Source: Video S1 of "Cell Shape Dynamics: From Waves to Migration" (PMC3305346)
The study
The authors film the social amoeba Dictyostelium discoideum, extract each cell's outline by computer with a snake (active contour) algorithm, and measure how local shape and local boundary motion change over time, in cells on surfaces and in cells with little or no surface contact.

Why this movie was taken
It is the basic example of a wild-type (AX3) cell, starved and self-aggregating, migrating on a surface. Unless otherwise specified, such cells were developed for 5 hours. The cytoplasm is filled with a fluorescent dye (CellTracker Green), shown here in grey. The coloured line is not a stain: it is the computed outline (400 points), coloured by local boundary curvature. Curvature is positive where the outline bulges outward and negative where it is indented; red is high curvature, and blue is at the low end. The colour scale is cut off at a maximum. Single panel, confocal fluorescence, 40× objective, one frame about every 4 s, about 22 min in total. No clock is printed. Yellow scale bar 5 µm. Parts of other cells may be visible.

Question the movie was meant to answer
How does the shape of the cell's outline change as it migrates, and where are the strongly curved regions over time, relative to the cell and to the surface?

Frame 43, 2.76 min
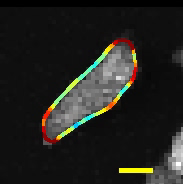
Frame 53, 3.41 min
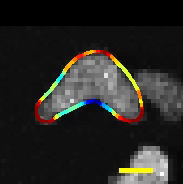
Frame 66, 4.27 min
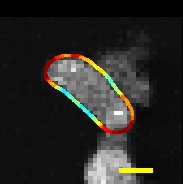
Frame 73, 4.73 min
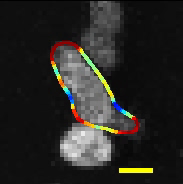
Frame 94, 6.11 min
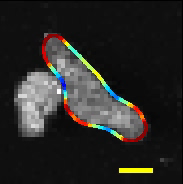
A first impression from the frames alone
Front corners become bulges that pass backward along the cell at about its own speed while nearly standing still on the surface. Seen: bypassed corners and the indentations beside them pass from front to mid-cell to rear. They shift about 0.2-0.7 µm in the clearest cases (about 1.3-2.4, 4.3-5.3, 9.3-10.5 and 18.5-19.4 min), while the body advances 6-10 µm. At 21.54-22.00 min the field edges support this directly. Not every feature holds: a corner at 20.6-21.0 min slides rearward by 1-2 µm and flattens, and the last shoulder softens. Inference: adhesion may pin old pseudopods. Alternatively the cortex may generate bulges at the front that travel rearward as a wave, with the surface only gripping it. The imperfect pinning leaves room for a wave with its own speed.

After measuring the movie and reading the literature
Side bulges stay put while amoeba slides past
In one crawling amoeba the pattern of bulges and dents on the sides passes to the rear about as fast as the cell advances, so it stays roughly still on the surface (clearer for dents than for single bulges), as the source paper already reports from this same movie.

A crawling Dictyostelium cell carries bulges and dents along its flanks. The first reader saw them pass from front to rear while nearly standing still on the surface, and suggested pinned old protrusions or a travelling cortical wave gripped by the surface.

What failed first. Contact and cause cannot be tested in this movie. Single bulges do not clearly stand still: against a round neighbouring cell (frames 154-192) only 5 of 18 bulge matches are still and 8 of 18 ride with the cell; against true field edges (327-336) 2 of 6 are still and 4 of 6 slip backward. Dents do better, 11 of 24 and 5 of 10. The cliff movie S6 shows no net direction when all tracks are counted (22 of 50 bulges toward the cliff).

What holds. The window follows the cell, so I used the cell frame and outside landmarks. In 4 of 4 stretches the flank curvature pattern moves toward the rear at 8.2-9.9 µm/min over 31.5 s, above a shuffled control (ends settled). Body speed, measured once, is 11.2 µm/min. In a lab-frame test without linking, where 0 is still and 1 rides with the cell, the pattern fits best at 0.3 or less in 6 of 6 tests, and a rigid control gives 1.0. Peaks are broad in the middle of the movie and sharp, on few frames, at the end. All 9 strong two-dimensional tracks shift less than half the body advance along the motion, but 8 are dents. So the pattern is roughly still in two landmark windows of one cell; sub-micrometre stillness of each bulge is not shown, and the early episodes lack landmarks.

Passage repeats clearly in S4 and weakly in S3, without a surface measurement; the round S7 cell nearly lacks dents.

The best explanation is that protrusions made at the front stop when they contact the surface and the body passes. That contact is present, and that waves run freely at about 35 µm/min without it, rests on the paper (Figs. 2-3), not on my measurements. A residual slip or a wave with its own speed stays possible, given the scattered bulges.

The source paper states the finding in its first Results section, marks two stationary peaks in this very movie (Fig. 1B) and plots its kymograph (Fig. 1C). Van Haastert (PMC3212573) described stationary side bumps months earlier. A sound reading of the movie, already published; nothing new is established.

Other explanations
(1) Window-following or linking artefact, about 5%. For: the window tracks the centroid. Against: rigid-ride control peaks at 1.0 while data peak at 0.3 or less; shuffled controls in a check.
(2) Wave with its own speed, slower than the cell on the surface or sliding rearward, about 15%. For: 8 of 18 bulge matches ride with the cell at 154-192, 4 of 6 move backward at the end, 3 of 4 y-only bulges move backward, dents creep forward about 20%. Against: pattern optimum near 0; matching errors and clipped landmark are enough to scatter single features.
(3) All curvature fixed in the cell frame: rejected for the pattern; zero-shift correlation is near 0 at 31.5 s in 4 of 4 stretches.
(4) Dents pressed by neighbours: possible at frames 70-100, not at 154-187 or 327-336.

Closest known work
PMC3305346 (source, opened): same movie, finding and explanation, plus contact and no-contact tests. PMC3212573, Van Haastert 2011 (passages opened): pseudopod tips drop to nearly zero speed on the surface, remain as stationary side bumps alternating left and right and are found in the rear about a minute later; in tail-attached and swimming cells bumps travel rearward, at about 13 µm/min when tail-attached. Same core result; differs in method and no-contact speed. Left as new: nothing established.

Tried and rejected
Weak-threshold peak linking made most features ride with the cell (21 of 34 bulge and 20 of 36 dent tracks above 0.75 of body advance at the lowest threshold; 13 of 29 bulges at the next). It is biased: on shuffled curvature it gives a median ratio of 1.00 and 69% 'riding', so it was set aside, not counted for or against. The neutral matcher was run afterwards and still gave mixed bulge results, which are reported. Unsigned single-track speeds in the cell frame (2-4 µm/min) mix short and turning tracks. S6: the speeds I list (10 bulge tracks, most 24-61 µm/min) were selected for motion toward the cliff; all tracks together show no direction; correlation beats its null at 1.6 s, barely at 3.1 s, and not at 4.7-6.2 s; time reversal only flips the sign. S3 300-380 fits a fixed pattern as well (r(0) 0.17 against peak 0.21, null 0.21). Edge runs in y only are mixed. Alignment of frames 20-36 assumes still flanks, so is no evidence. Cell ends were first mislabelled, then corrected. Figures were opened alongside early measurements, so later tests were not blind.

